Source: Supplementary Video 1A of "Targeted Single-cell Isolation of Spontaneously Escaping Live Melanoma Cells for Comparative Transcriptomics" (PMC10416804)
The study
The authors grow spheroids of a human metastatic melanoma cell line (WM983c-D2, a clone expressing the photoconvertible fluorescent protein Dendra2) inside a 3D collagen matrix. They compare gene expression of single cells in different states and use drugs to test candidate genes in spheroid growth and invasion.

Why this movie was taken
It is the vehicle control (water added to the medium) for a test of naltrindole, a selective delta-opioid receptor antagonist; no drug is present here. One spheroid is shown in a single panel. Cyan is a display colour, most likely unconverted Dendra2 in the cells; the collagen is not labelled. Frames are probably maximum intensity projections of confocal z-stacks (10x objective) of the imaged half of the spheroid, as in the matching figure. One frame per day, 8 frames; the number at top left is the day (0 to 7). The caption calls these days post-implantation, but the methods place implantation the day before day 0, with day 0 imaged just before vehicle was added. Scale bar 200 µm.

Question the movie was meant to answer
How do the size, outline and surroundings of a vehicle-treated spheroid in collagen compare from day to day, and what do any cells outside the main mass look like?

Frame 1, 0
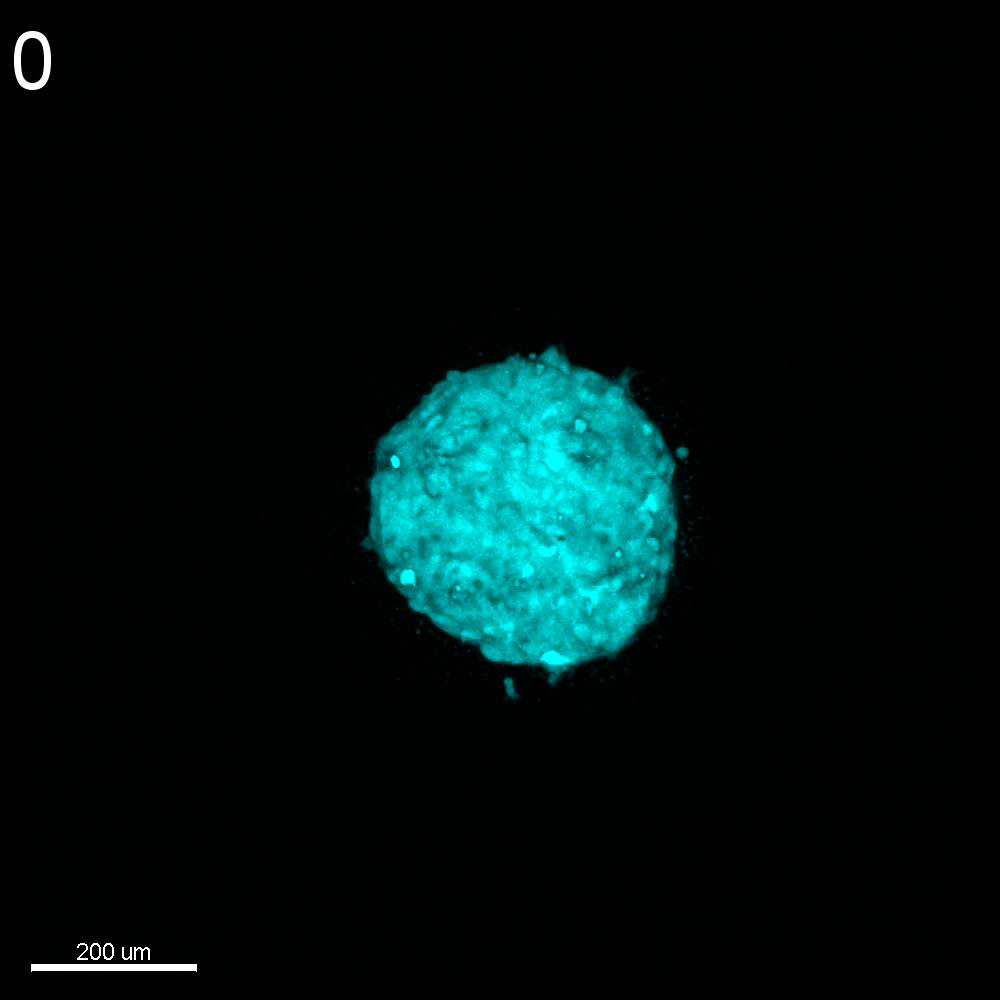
Metastatic melanoma cells that stick to one another have built a compact spheroid, a small model of a tumour nodule, and it now sits in a collagen gel standing in for dermal matrix. In such cultures, cells divide mainly in the well-fed outer layers. Rim cells grip collagen through integrins, pull with actomyosin, and may squeeze or digest their way outward, so growth and invasion can proceed together. The wider experiment asks whether blocking the delta-opioid receptor alters either process. This spheroid will receive only water, so it sets the baseline.

About a day after embedding, the cells still hold together as one nearly round mass roughly 370 µm across, with a mostly smooth edge, which suggests that cohesion dominates over escape. Invasion has barely begun: a few short, pointed protrusions break the rim, probably cells first pulling on the matrix. One small rounded body and one short elongated one lie just outside, and these could be early leavers or material shed during implantation. The finer specks around them look too small to be whole cells and are probably debris or vesicles. Dendra2 marks cells throughout the mass; its few very bright, compact spots could be high expressers or rounded, dying cells, but a projection cannot show the state of the core.

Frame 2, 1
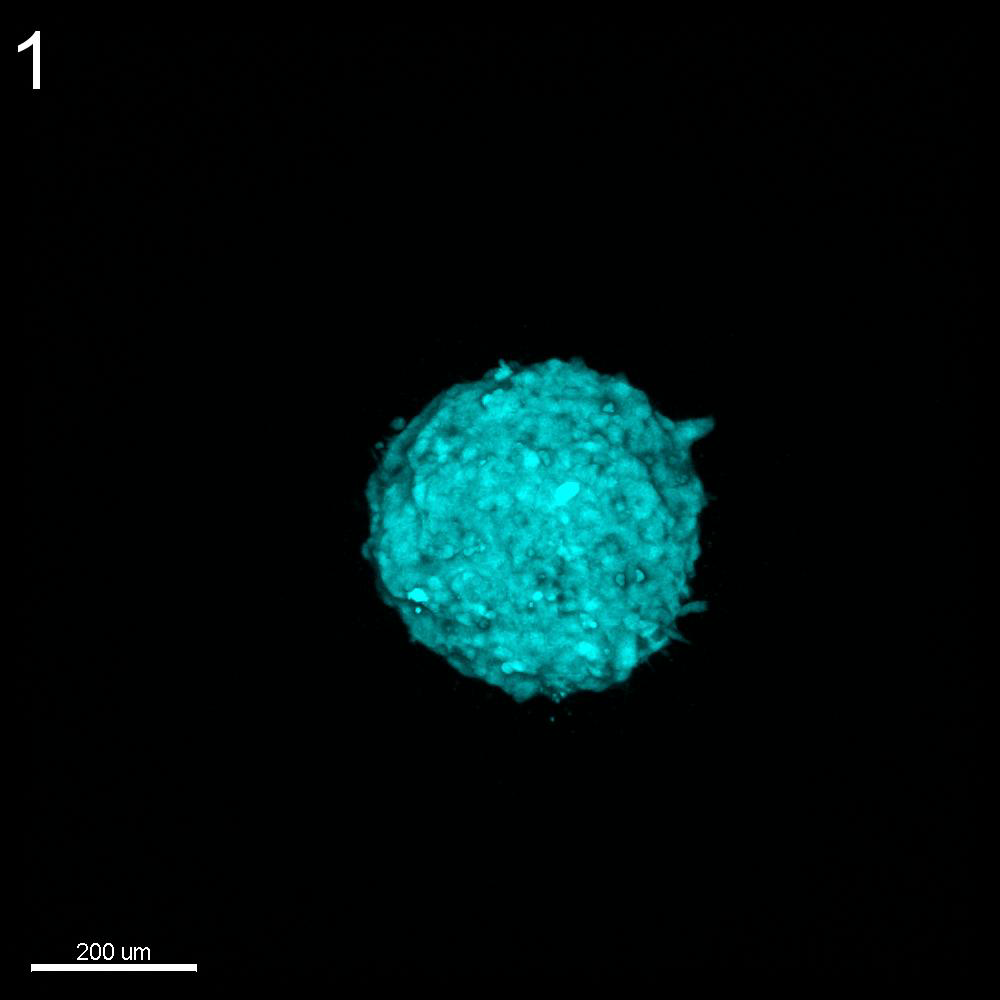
The spheroid is enlarging as a cohesive mass, while a few rim cells start to probe the collagen. Its mean diameter rises from about 375 to 400-410 µm, slightly more across its narrower axis, so it becomes rounder; this would be about a quarter more volume if it stays spherical. Cell division probably drives most of this, although loosening of cell packing or slight flattening could contribute.

The once smooth surface is now knobbly, with many rounded cell outlines. Rim cells may be dividing or relaxing their shared contractile tension. On one flank, a tapered protrusion reaches about 40 µm into the gel, roughly one cell length, with several thinner spikes further along the rim. These look like cells extending along collagen fibres while still anchored to their neighbours.

No clear leader has detached. The two bodies outside the rim on day 0 are no longer separate; the expanding edge may have reached them. Most surrounding specks are gone, which fits debris better than migrating cells.

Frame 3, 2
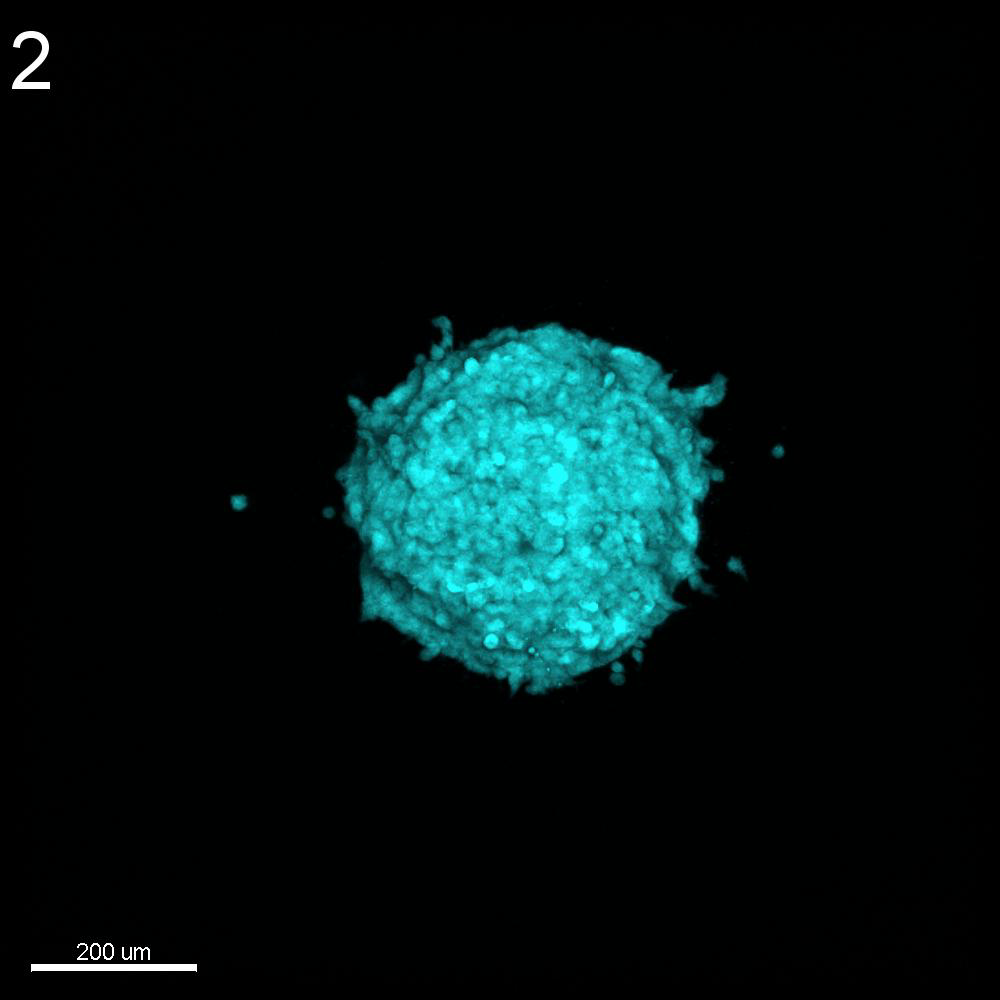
Invasion has now joined growth: single melanoma cells appear in the collagen, clear of the spheroid. One lies about 130 µm from the rim, another about 90 µm, with others closer in. If they left since day 1, the farthest averaged at least 5 µm per hour, plausible for melanoma cells in collagen. Most are compact and rounded, which would suit amoeboid squeezing with little matrix grip, but a still image cannot exclude cells that are dividing, dying or passively displaced. One closer cell is angular and pointed, suggesting adhesion to fibres.

Other cells advance while still attached. The flank protrusion has lengthened to roughly 60 µm and become blunt and bent, and a curled, beaded strand, probably several cells in file, emerges elsewhere. Pointed extensions now stud much of the rim.

The main mass widens from about 405 to 435 µm, nearly a quarter more volume if spherical and so about as fast as the day before. Probable proliferation therefore far outpaces the few departures.

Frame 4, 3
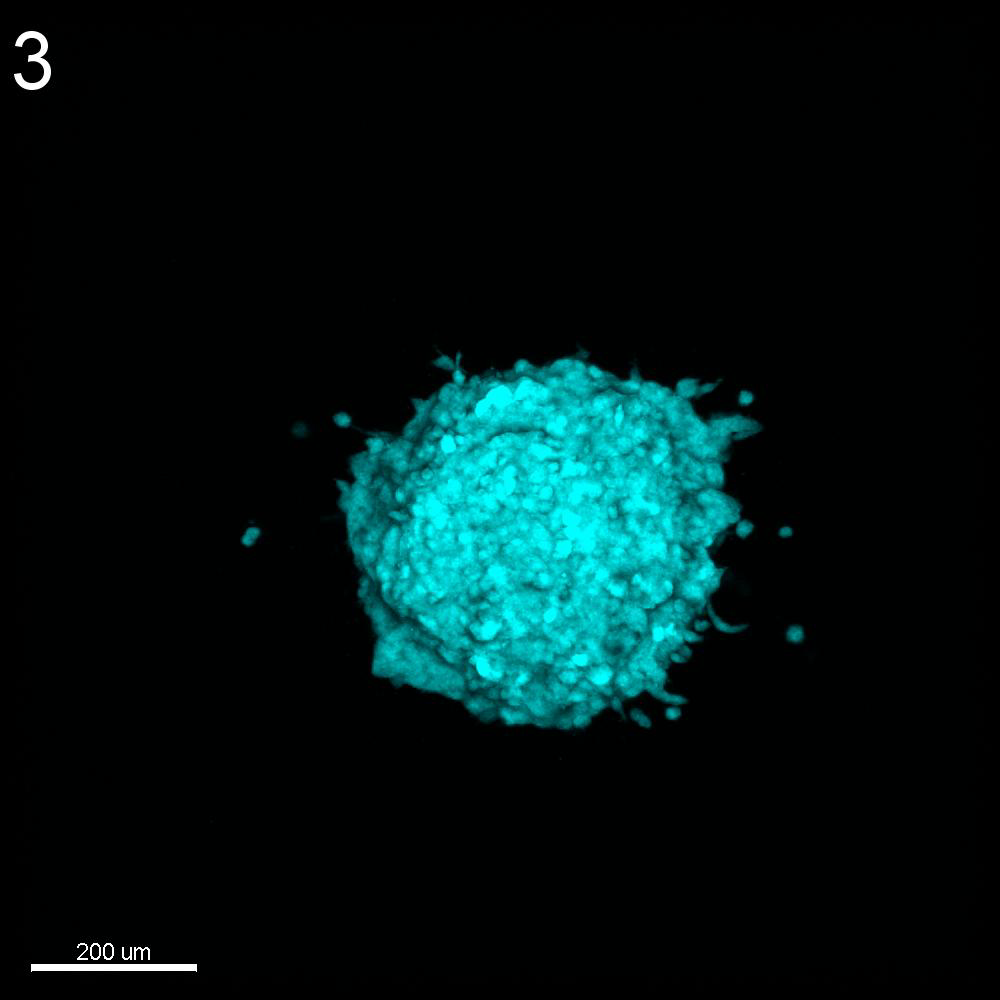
Invasion now increases more clearly than bulk growth. About nine or ten separate bodies lie in the gel, up from about six, while the mass widens only to roughly 445-460 µm, about an eighth more volume and half the previous day's rate. A handful of departures is far too few to explain this; slower net division, cell death or tighter packing is likelier.

More cells now appear to be gripping the matrix. Spindle-shaped cells, including a curved one about 50 µm long, point outward from the rim, and pointed cells replace the curled strand. One rounded cell trails a thin process toward the rim, perhaps a retraction fibre.

Groups also advance together. The flank protrusion has broadened and tapered, and an angular corner has grown into a straight-edged slab, perhaps cells under tension between anchor points or following a gel boundary.

Allowing for a shift of the whole field, the farthest cell on day 2 has stayed put and is now a touching pair. It probably divided, so its roundness, which I read as possibly amoeboid, may instead have reflected a stationary or mitotic cell. It may also never have migrated fast: it could have been carried out at implantation and missed by the earlier stacks.

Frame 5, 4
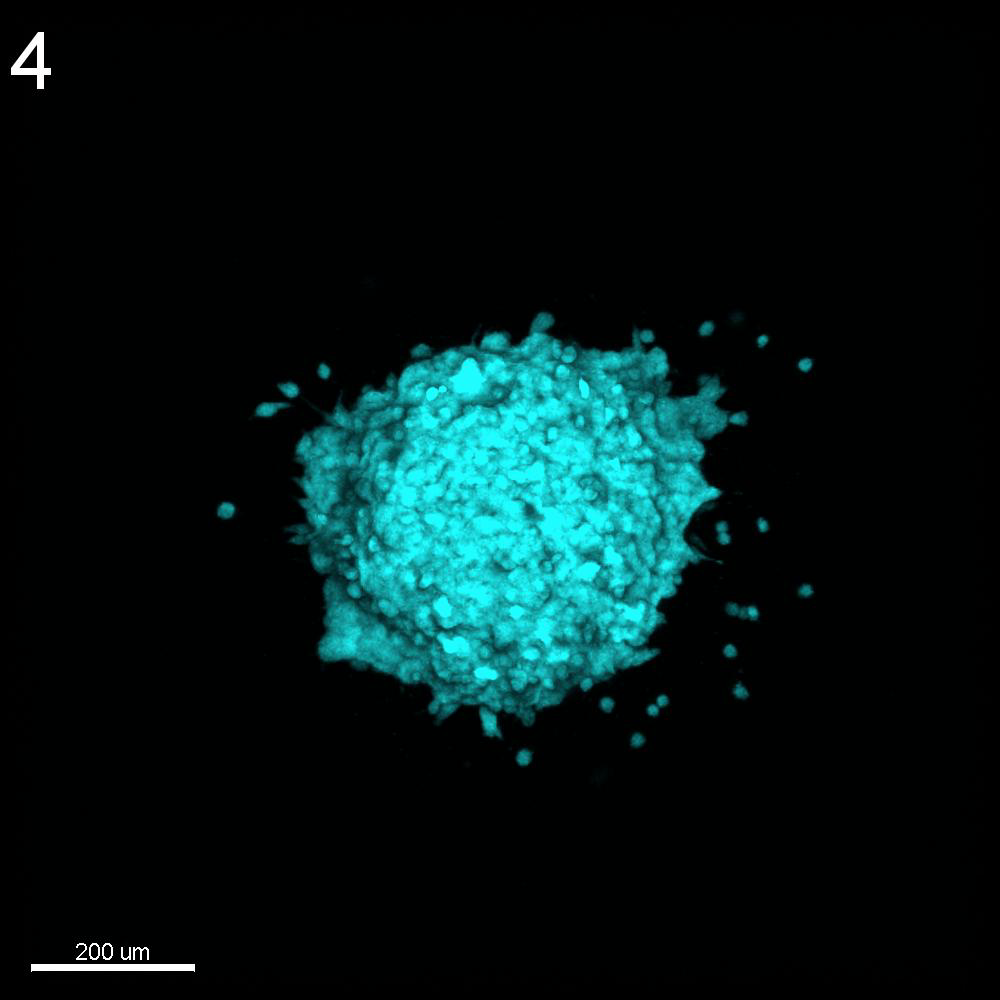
Single-cell escape accelerates sharply while the mass keeps growing. About 22 to 25 separate bodies now lie in the collagen, against nine or ten a day earlier, with the farthest roughly 150 µm from the rim. Fresh departures probably account for most of them, with some division outside. Most are compact and round, with few spindles, so the shift toward matrix-gripping shapes I described on day 3 has not held; amoeboid movement, mitosis or poor adhesion could each explain this. Most lie beside one half of the rim, perhaps where the collagen is looser or better aligned.

Attached groups also advance: the flank protrusion has become a broad, lobed front, and the slab on the opposite side pushes farther out with pointed corners, as expected if cells pull together. The mass reaches about 465-485 µm in mean diameter, so day 3's slower widening was not a plateau.

The distant touching pair now looks like one body, which weakens my division reading, although overlap in projection could hide a partner.

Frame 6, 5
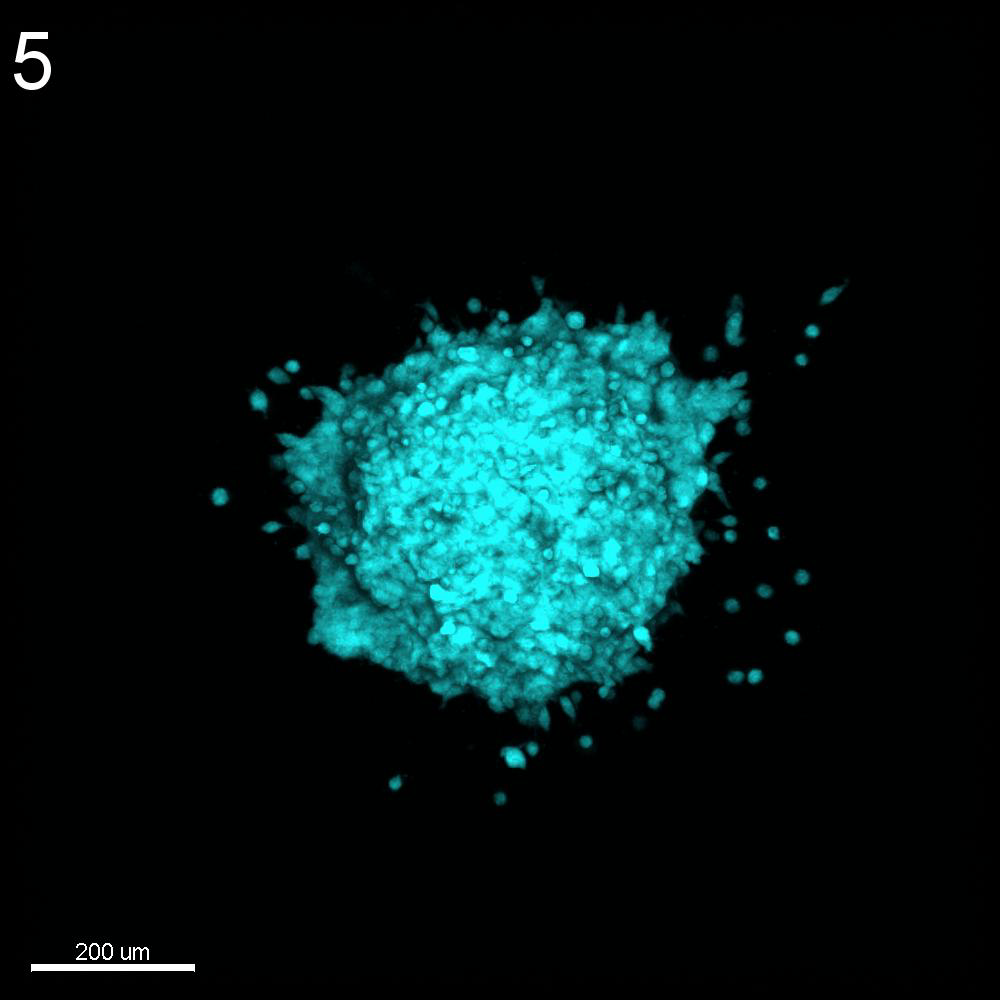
Escape continues and spreads around more of the rim, while the mass keeps growing at much the same pace. About 33 bodies now lie outside it, up from 22 to 25, including new ones along stretches that had few, although one half still dominates. The mass measures roughly 485-505 µm, about an eighth more volume if spherical. All the visible escaped cells together amount to well under 1% of that volume, so loss of cells to the gel hardly drains the spheroid.

Many detached cells barely travel. After allowing for a shift of the whole field, about half of the previous day's isolated bodies have a counterpart within a cell length of where they were, and the farthest are still about 150-160 µm from the rim. This weakens my amoeboid reading: much of the increase looks like new release or division of nearly stationary cells. One is now a close pair, possibly daughters.

Shape seems to switch. A spindle-shaped cell has probably become compact, while a new, outward-pointing spindle is among the farthest, suggesting adhesion-based migration. The flank protrusion extends and tapers, but the opposite slab hardly advances.

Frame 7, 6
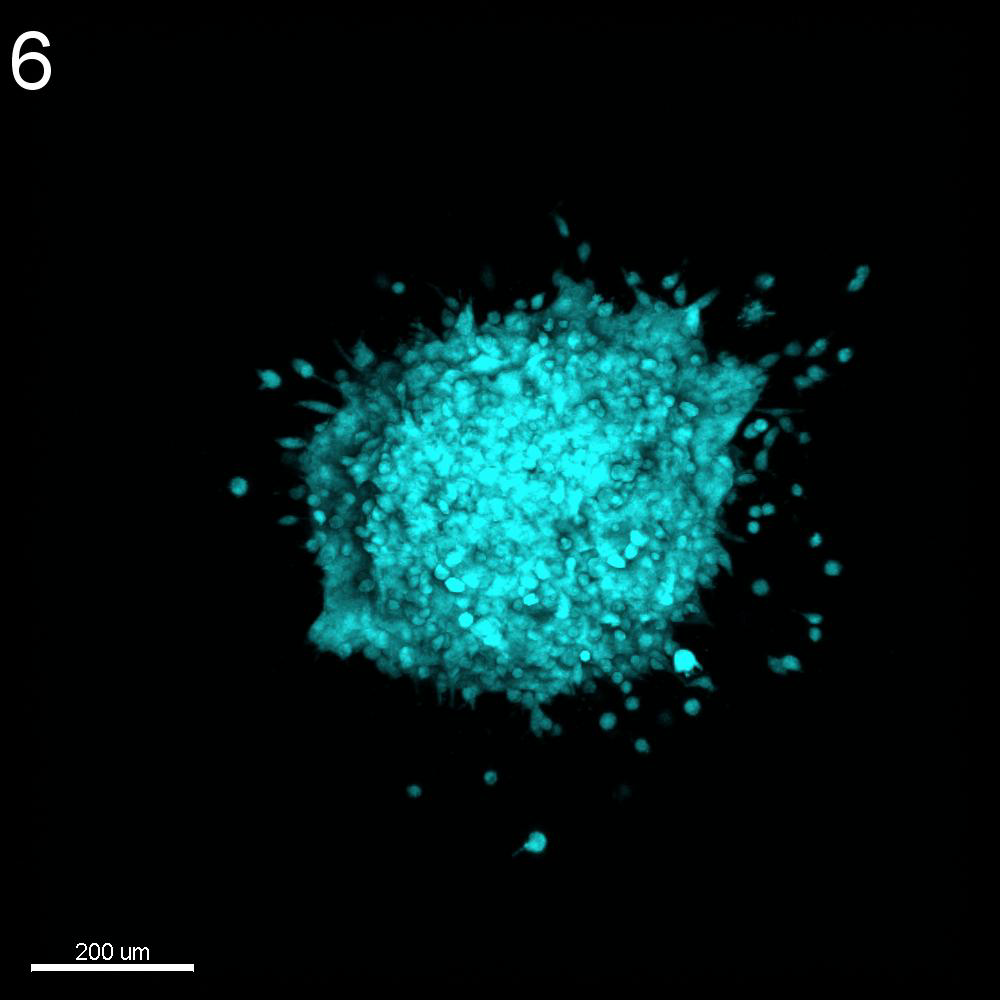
Dispersal and bulk growth now advance side by side. About 50 bodies lie outside the mass, up from roughly 33, and the mass itself widens by about 20-25 µm to 510-525 µm, roughly 15% more volume if spherical. The visible escapees remain well under 1% of the tumour's volume, so they extend its reach without draining it.

Migration speed varies widely between cells. After allowing for a shift of the field, one large, bright rounded cell seems to have moved about 115-120 µm outward, averaging nearly 5 µm per hour. Identified by its brightness, it is now among the farthest and bears a thin process. Another bright cell is probably pulling free of the rim, with ragged processes. Elsewhere, several round cells hardly move.

The distant spindle I took for a migrating cell also stayed put and now looks two-lobed, perhaps dividing. A neighbouring elongated cell has become frayed, through fine protrusions or fragmentation.

Attached cells still reshape the edge: the flank protrusion broadens into a straight-sided fan without clear advance, while the opposite slab draws into a sharper corner, probably under tension.

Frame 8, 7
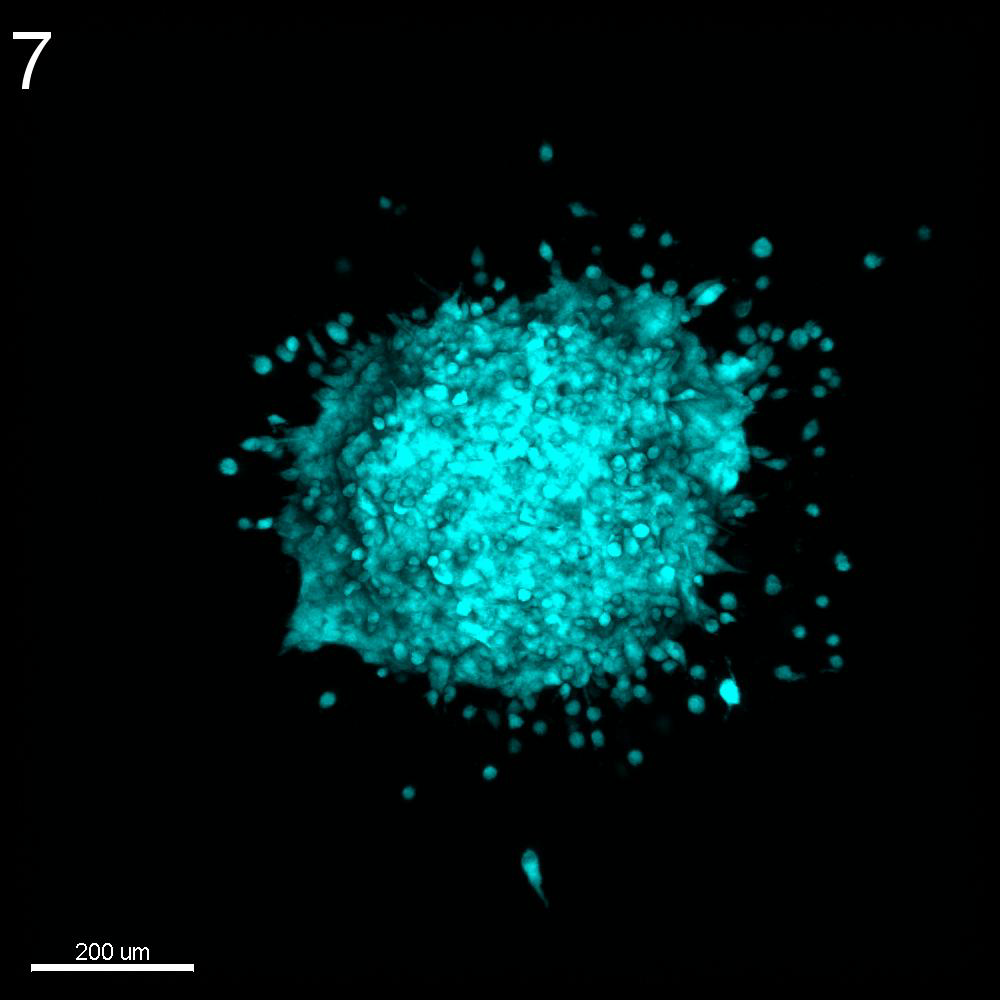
Dispersal carries the tumour farthest, while the mass goes on enlarging more slowly. About 75-80 bodies now lie in the collagen, up from roughly 50, and the mass widens to about 520-550 µm, mostly along its already longer axis. New bodies appear around much of the rim, including a stretch that had few. The farthest lies about 250 µm out, possibly a daughter of the two-lobed cell nearby, though daily frames cannot prove that.

The best-tracked cells favour adhesive migration. The very bright cell has moved about 70-90 µm outward, at least 3 µm per hour, with thin processes at both ends. The distant rounded cell has advanced and become about 65-70 µm long, with a new outward process, probably gripping fibres. Most others stay compact, and some barely move.

The flank fan loses its straight edge beside a cluster of detached bodies, possibly shedding them, while the opposite corner advances about 40 µm and ends in a fine point. Without drug, then, this spheroid both grows and invades, through attached groups and single cells.

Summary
Melanoma cells in a cohesive spheroid can multiply as a mass, advance into collagen while attached, or detach singly. This spheroid showed evidence of all three. On day 0 it was compact, smooth-edged and about 375 µm wide. By day 1 it had widened to about 405 µm, probably through division, and rim cells had begun to probe the gel. Isolated cells appeared on day 2. Detached bodies then rose from about 10 on day 3 to 22-25 on day 4, 33 on day 5, 50 on day 6 and 75-80 on day 7. The mass gained about a quarter in volume per day until day 2, then about 10-15% per day, reaching 520-550 µm. The visible escaped cells make up well under 1% of its volume, so slower division, death or packing, rather than departures, must explain the lower rate. Meanwhile, one flank protrusion broadened into a multicellular front, and the opposite slab was drawn into a pointed corner, probably by actomyosin pulling on collagen. Most detached cells stayed round and many barely moved, while a few elongated or process-bearing cells travelled outward.

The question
The movie answers this clearly for size, outline and surroundings, and only partly for cell behaviour. The spheroid widened about 1.4-fold, shown best by days 0 and 7. Its outline went from smooth (day 0) to studded with short protrusions (day 2), then angular with broad attached fronts (days 4-7). The surrounding gel went from nearly empty to populated by single cells, with the sharpest early rise at day 4. Most outside cells were compact and round, and a minority were spindle-shaped or had thin processes (days 5 and 7). Daily projections of one spheroid cannot separate division, release and death, show cell depth, or say anything about naltrindole.

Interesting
First, detached bodies doubled roughly every 30-40 hours from day 2, much faster than the mass grew. Division outside could contribute substantially alongside release, although many new bodies near the rim favour release. Confidence is low, because counts are approximate. Photoconverting only rim cells, then imaging every 20 minutes with a nuclear marker, would separate the two.

Second, the slab's corner has concave edges and almost no detached cells beside it on day 7, while cells scatter from the opposite flank. Strong cell-cell tension may restrain escape there, or the collagen may differ. The pattern is clear, but its cause is uncertain. Collagen reflection imaging, bead tracking and local laser cuts would test it.

Third, outside cells seem to differ in motility. The distant body first seen on day 2 kept its place beside the spheroid to day 7, and about half of day 4's bodies had a counterpart in place on day 5, while a bright cell covered more than 100 µm in one day. Lasting cell states or transient shape changes could explain this. Confidence is moderate, because few were tracked and identity rests on position and brightness. Frequent imaging with viability and division reporters, then integrin, ROCK or protease inhibition, would help.

